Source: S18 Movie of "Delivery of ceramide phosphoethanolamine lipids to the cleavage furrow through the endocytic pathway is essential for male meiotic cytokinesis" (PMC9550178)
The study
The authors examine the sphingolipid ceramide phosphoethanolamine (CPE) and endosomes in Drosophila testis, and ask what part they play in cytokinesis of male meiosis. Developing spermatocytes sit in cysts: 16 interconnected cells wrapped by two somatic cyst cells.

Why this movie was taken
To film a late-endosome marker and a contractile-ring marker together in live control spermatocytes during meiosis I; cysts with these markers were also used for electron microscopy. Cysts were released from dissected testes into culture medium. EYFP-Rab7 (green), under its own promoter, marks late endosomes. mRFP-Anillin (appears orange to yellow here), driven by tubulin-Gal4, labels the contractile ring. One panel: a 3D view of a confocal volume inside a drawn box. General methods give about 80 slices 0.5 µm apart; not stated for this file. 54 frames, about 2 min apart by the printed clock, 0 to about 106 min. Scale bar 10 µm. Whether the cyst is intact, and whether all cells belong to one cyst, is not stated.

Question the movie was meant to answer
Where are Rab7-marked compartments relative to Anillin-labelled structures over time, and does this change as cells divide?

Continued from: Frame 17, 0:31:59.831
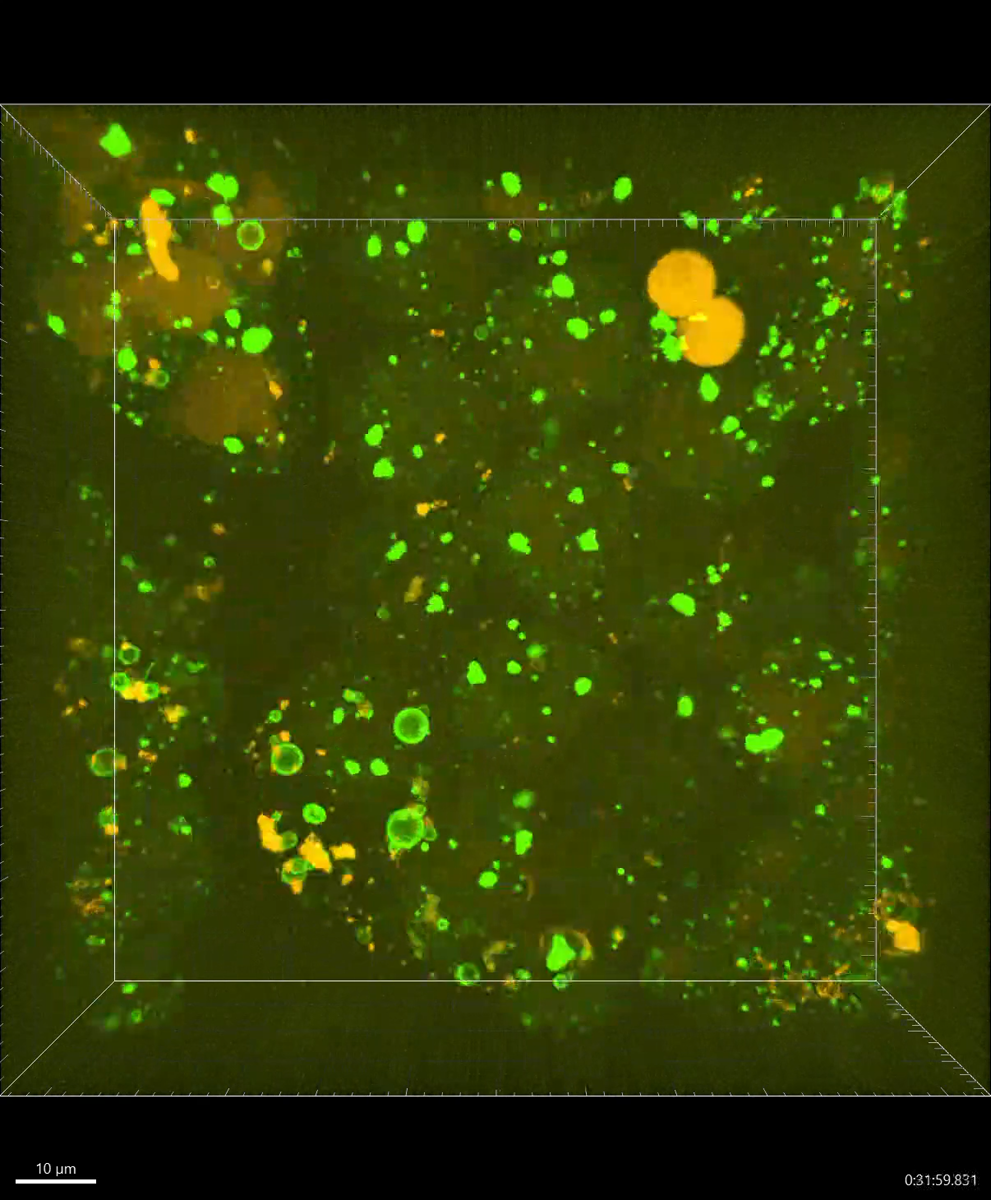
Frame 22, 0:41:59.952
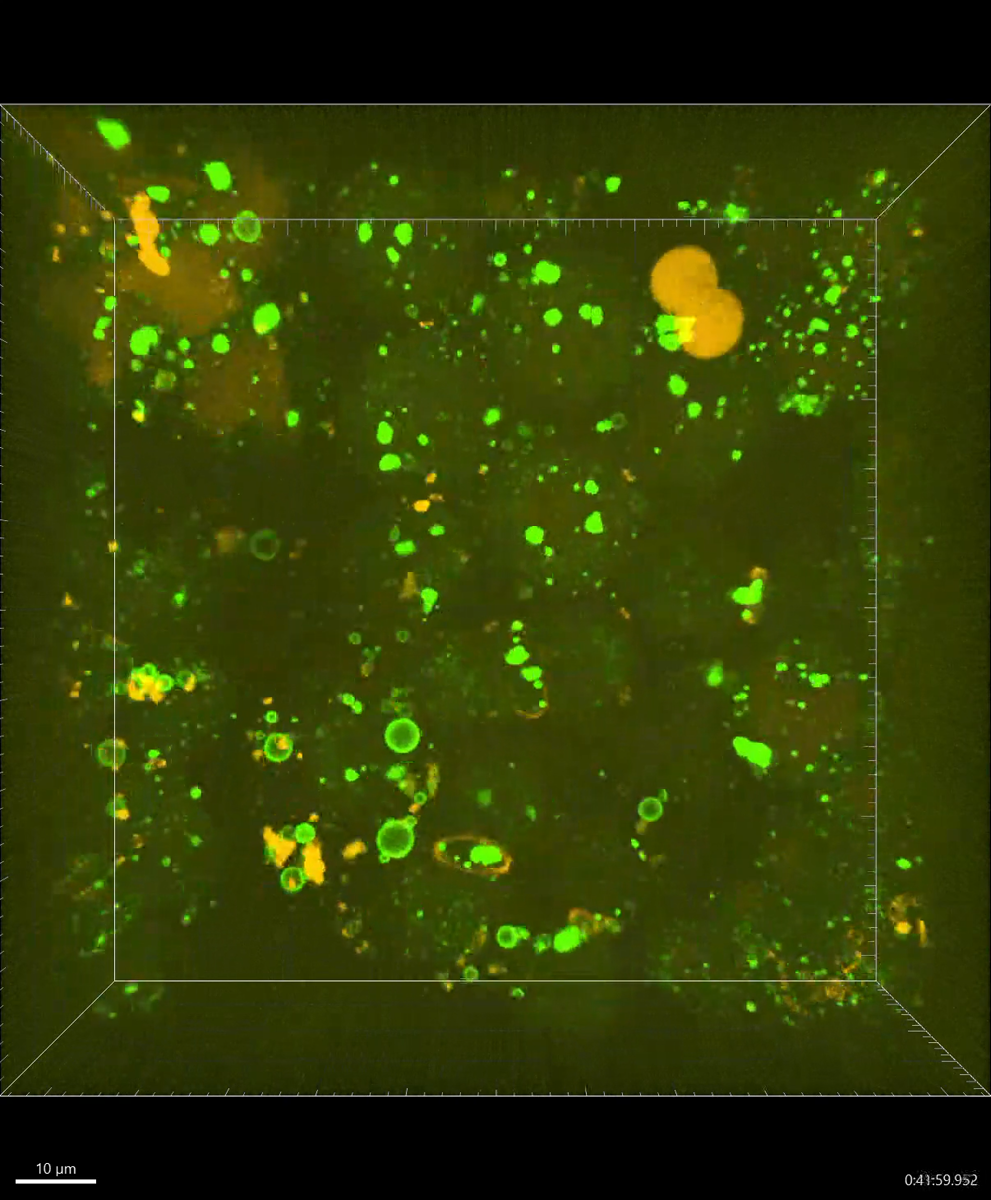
Spermatocytes are now building and closing rings in quick succession, and late endosomes are moving into them. Beside the swollen endosomes, an Anillin ring is outlined by 36 minutes at about 13–14 µm and narrows to roughly 9 µm by 42. Its edge is the arc I noted just above the first ring. Two late endosomes inside it or at its rim in projection draw together and are touching by 40 minutes, though fusion is not shown.

In a cell to the right, the thin edge-on line brightens into a ring about 13 µm long at 34 minutes and shortens to 7–8 µm by 42. Several small late endosomes are already strung along it at 34, and a large one then travels about 8 µm toward it, reaches it by 38 and stays between its two Anillin-rich edges. This is the first movement that fits recruitment, probably along spindle microtubules, although projection hides true contact. More centrally, a faint arc forms beneath endosomes now lined up in a short file. These rings arise where faint whole-cell Anillin spheres lay at the start, supporting the idea that those cells had already released it.

The first ring has shrunk to a small Anillin patch, with its large endosome now lying mostly beside it. The bright pair still retains Anillin.

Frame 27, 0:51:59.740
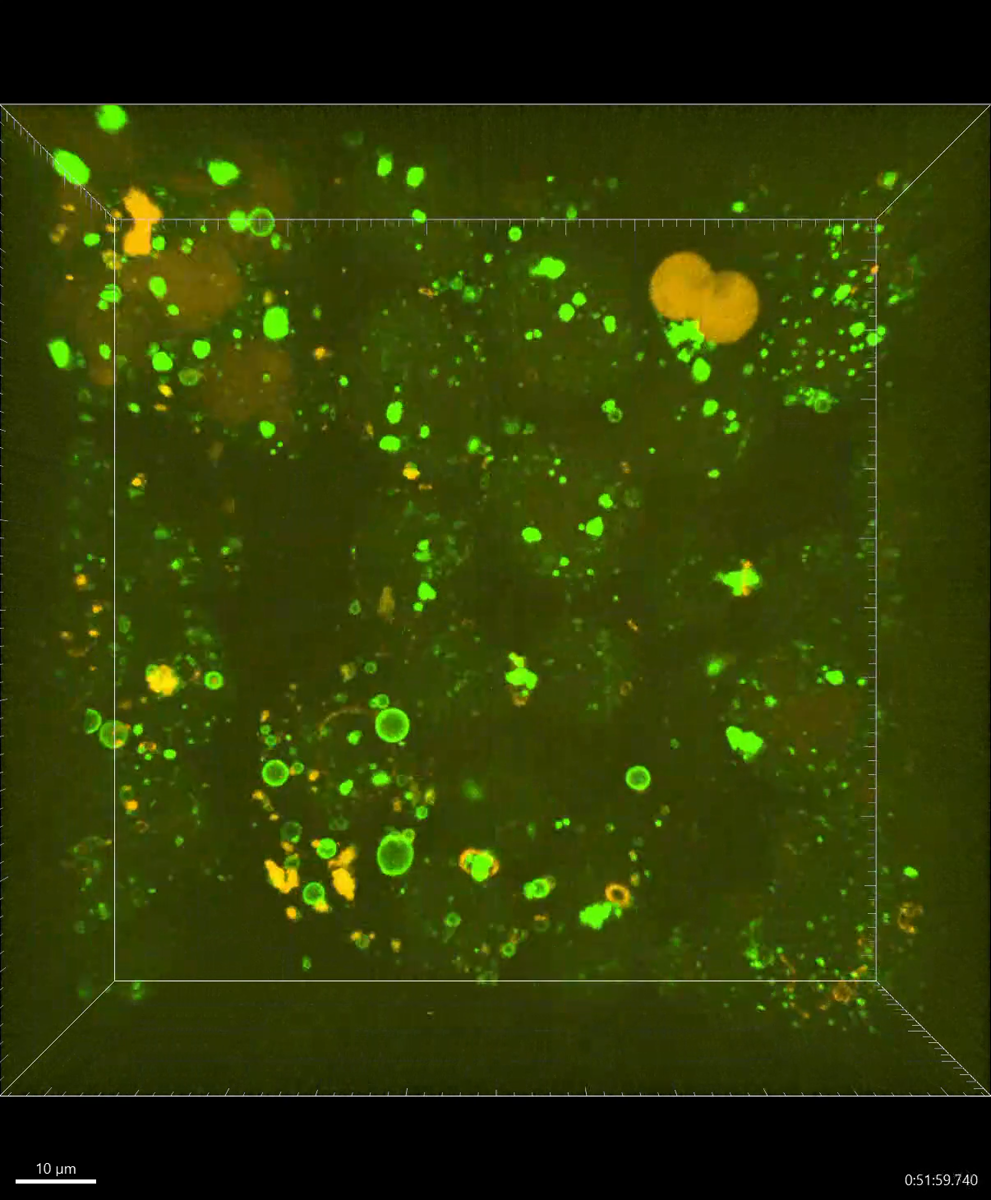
Late endosomes are now being packed into closing furrows in at least three spermatocytes. Beside the swollen endosomes, the Anillin ring tightens from about 9 to 5 µm, and the Rab7 bodies inside it come to fill most of its opening. In the central cell, the faint arc resolves by 44 minutes into a tilted ring about 10 µm long around the file of endosomes. As it shrinks by roughly half, the file compacts into one cluster. The right-hand endosome stays between the converging ring edges. This repeated pattern strengthens the case for endosomes associating with the furrow, although simple trapping by the narrowing cytoplasm would also concentrate them.

The first ring's Anillin patch now opens to view as a ring about 3 µm wide, so it has probably settled as a ring canal instead of closing completely; its large endosome lies alongside. A new thin Anillin arc appears by 48 minutes beside the upper swollen endosome, suggesting another cell is starting assembly. The bright pair still keeps its Anillin.

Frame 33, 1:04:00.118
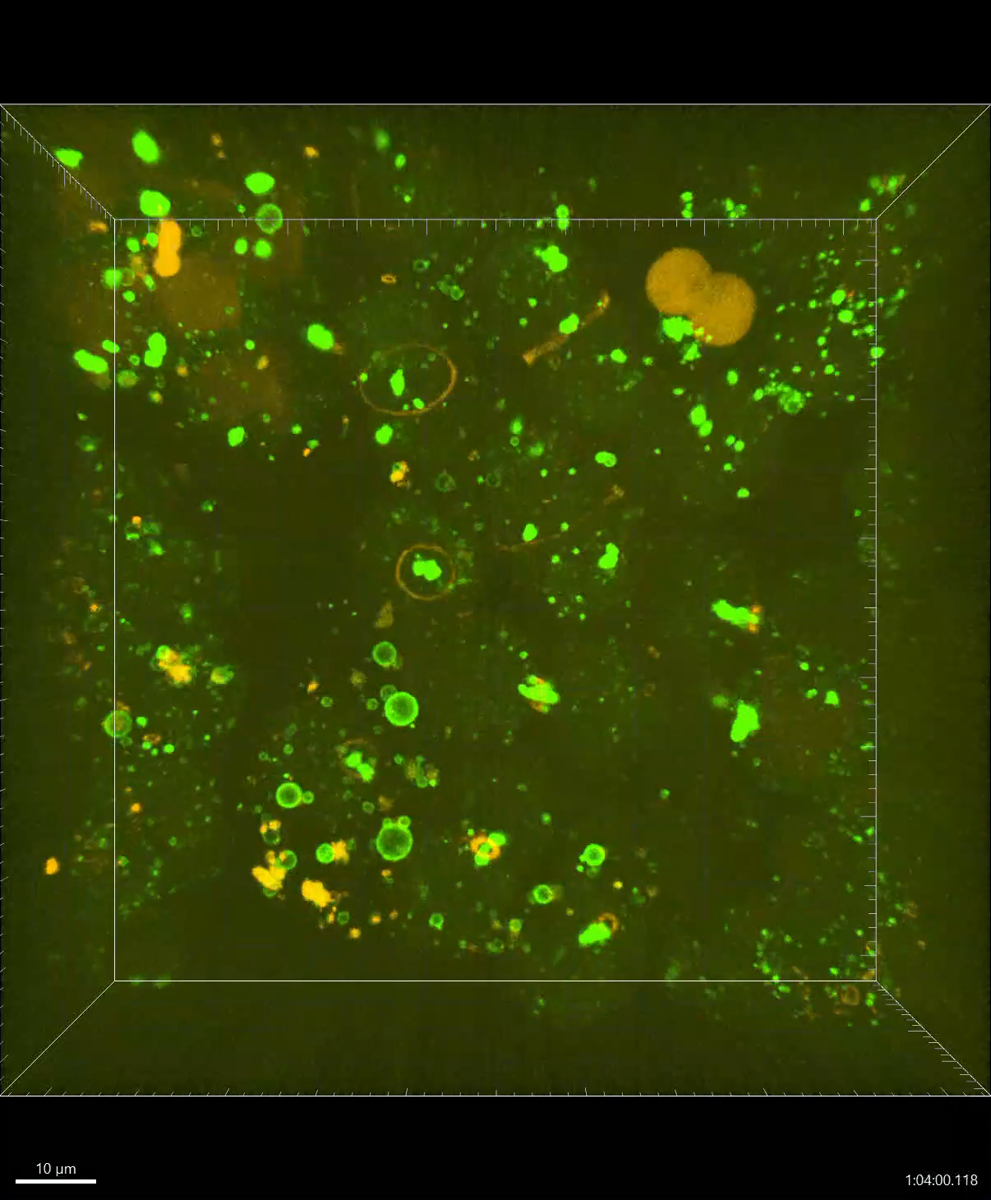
Spermatocytes that lost nuclear Anillin earlier are now assembling and closing furrows, in much the same order as their nuclei emptied. The cell beside the upper swollen endosome, one of the first two to release, completes its ring and narrows it to about 5 µm with two late endosomes inside. In the other early cell, a faint arc at 54 minutes becomes a ring about 11–12 µm across by 58, then narrows to roughly 7 µm. By 60, a wide tilted ring and a nearly edge-on one, each about 15–16 µm long, appear above it and shorten to 12–13 µm; a faint arc at 64 suggests another. Each arises where a nucleus faded some 40–50 minutes before, which strongly supports the inferred release and fits a first meiotic division lasting about an hour in other recordings (PMC5957430).

In the round ring, late endosomes gather from a loose file into a central cluster while about 2 µm still separates them from the rim. Squeezing by the furrow cannot easily explain that, so central-spindle microtubules probably help, though they are unlabelled. The two larger rings also hold endosomes near mid-span in projection.

Lower down, older rings slow or stall at a few micrometres with endosomes still inside or alongside, probably settling as ring canals. The swollen endosomes stay outside the rings.

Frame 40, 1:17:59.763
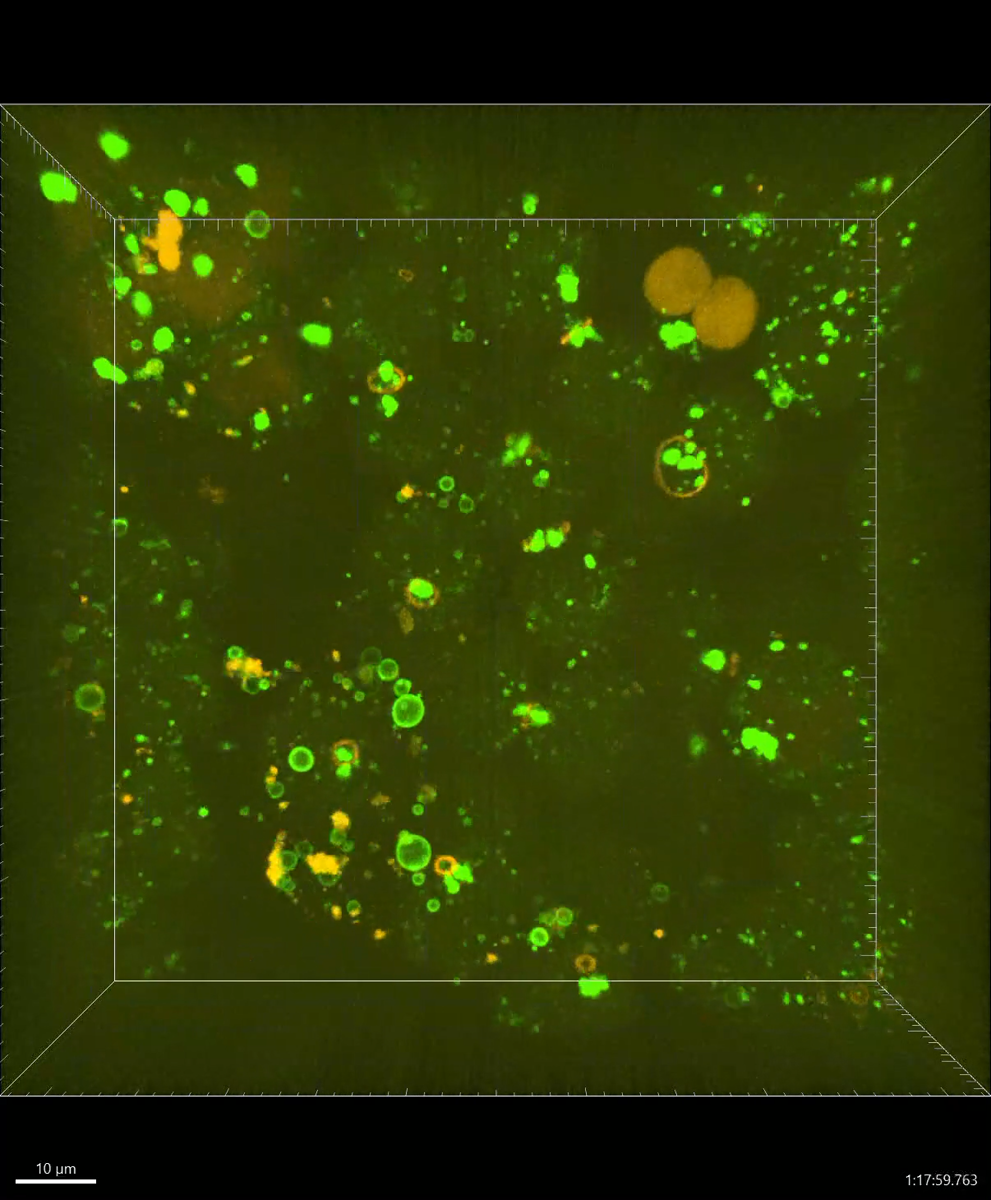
The upper spermatocytes are now carrying their furrows through, each with late endosomes drawn into the opening. The wide tilted Anillin ring closes from 12 to about 6–7 µm by 72 minutes, then slows to 4–5 µm by 78; its nearly edge-on neighbour shortens to about 5 µm. The faint arc proves to be a real ring, about 10 µm long at 72 minutes and roughly half that now, with two late endosomes between its edges. Near the centre of this group, where the faintest nucleus had been, late endosomes converge into one cluster by 70 minutes, and Anillin shows on its flanks by 76, probably a deeper ring. A dim arc near the top edge, seen at about 64–70 minutes, may be another.

Below the bright pair, which still keeps its Anillin, another cell assembles a ring about 12–13 µm across by 72 minutes, some 40 minutes after the nucleus there emptied. Its late endosomes are already loosely grouped when only a faint arc shows, then crowd together as the ring narrows to 7–8 µm. Grouping before tight constriction again favours transport over squeezing alone.

Older rings in the lower cells now hold at about 2.5–3.5 µm, supporting ring-canal formation. At several, the endosomes sit beside the rim, so association may loosen once constriction ends, although viewing angle could contribute.

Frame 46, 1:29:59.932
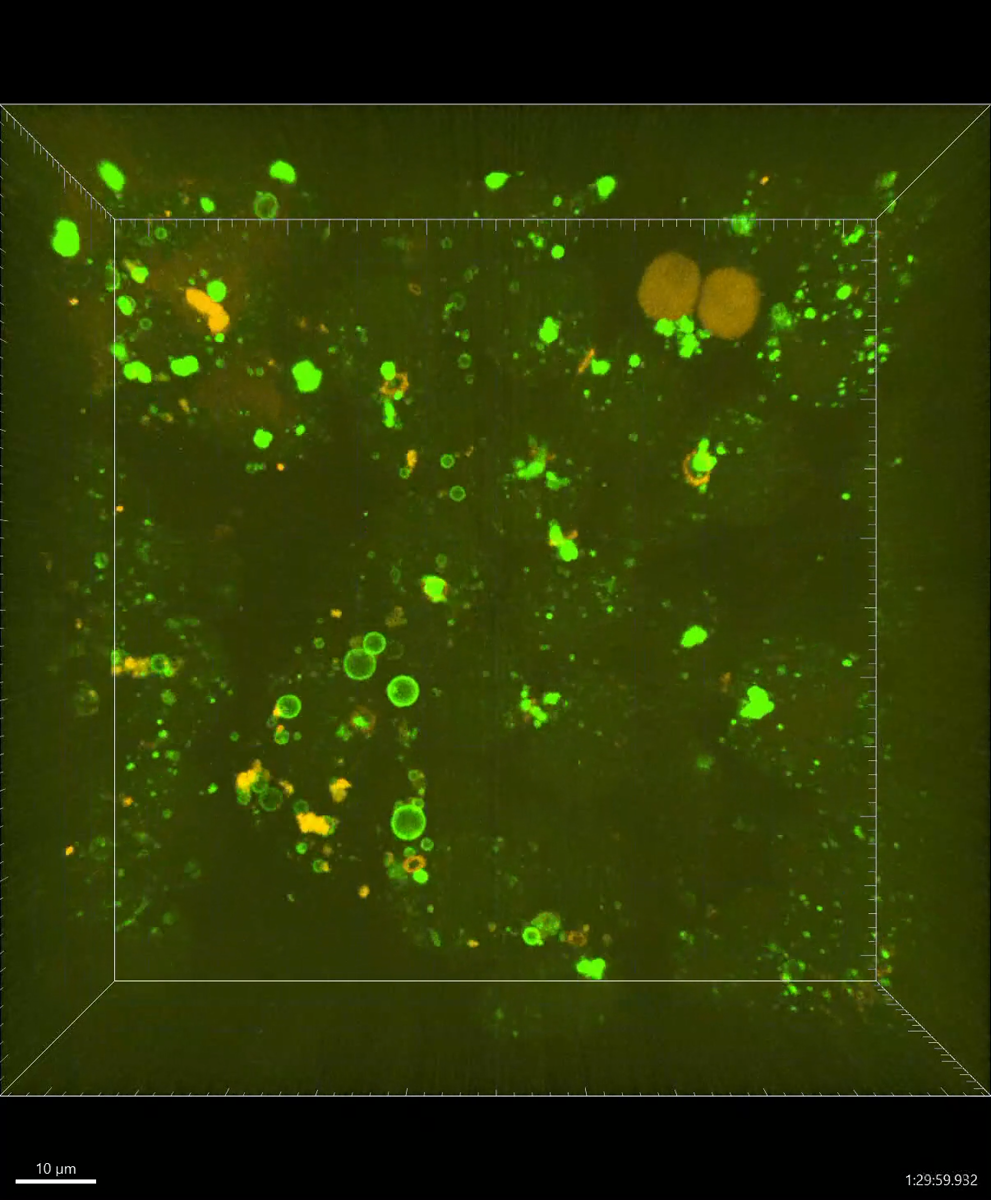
The last furrow to form is finishing its ingression, while older furrows settle into stable bridges. Below the bright pair, the Anillin ring closes from 7–8 µm to about 5 µm in the first four to six minutes, then slows to roughly 4 µm. Its late endosomes, still separate at the start, pack into one cluster that fills the opening and spills over the rim. Slowing at this width fits a ring becoming a ring canal, as male germ cells normally do instead of fully separating.

At older rings, late endosomes more often lie beside the opening. The formerly wide tilted ring, now about 3.5 µm, has endosomes on opposite sides; its edge-on neighbour shows as a short Anillin bar with an endosome next to it, and the central cluster breaks into several bodies. This strengthens the idea that association loosens after constriction, perhaps as the central spindle disassembles, though turning rings could mimic some of it. Other endosomes still cover their rings.

The bright pair retains its Anillin, and no new ring is clear.

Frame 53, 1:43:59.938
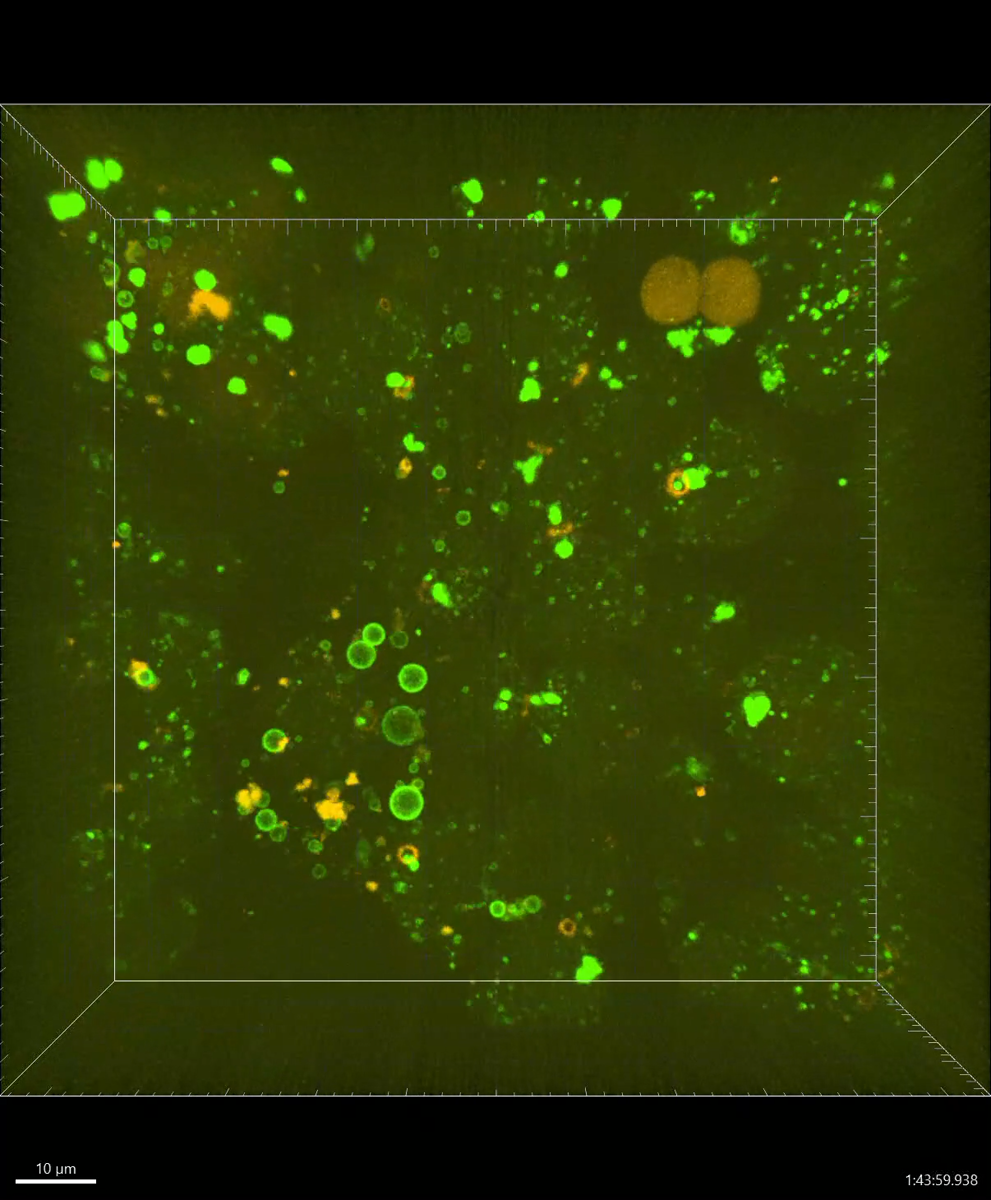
Spermatocytes have passed from furrow closure to stable bridges, and late endosomes are being divided between the two sides. The last ring to form narrows from about 4 to 3 µm and turns more face-on; its packed cluster now lies mostly beside the rim, with one small Rab7 body still inside. At another older ring, the covering endosomes separate and now flank a short Anillin bar. At the formerly wide tilted ring, one endosome stays at the rim while its partner moves away, from about 3.5 to 7 µm. These separations are stronger evidence than turning rings alone that association loosens after constriction, probably as midzone microtubules disassemble. Clusters at some other rings remain close by.

Among the swollen endosomes, a new faint one about 5 µm across appears by 96 minutes and persists; it may have swollen or moved into view. The bright pair keeps its Anillin, and no new furrow is clear.

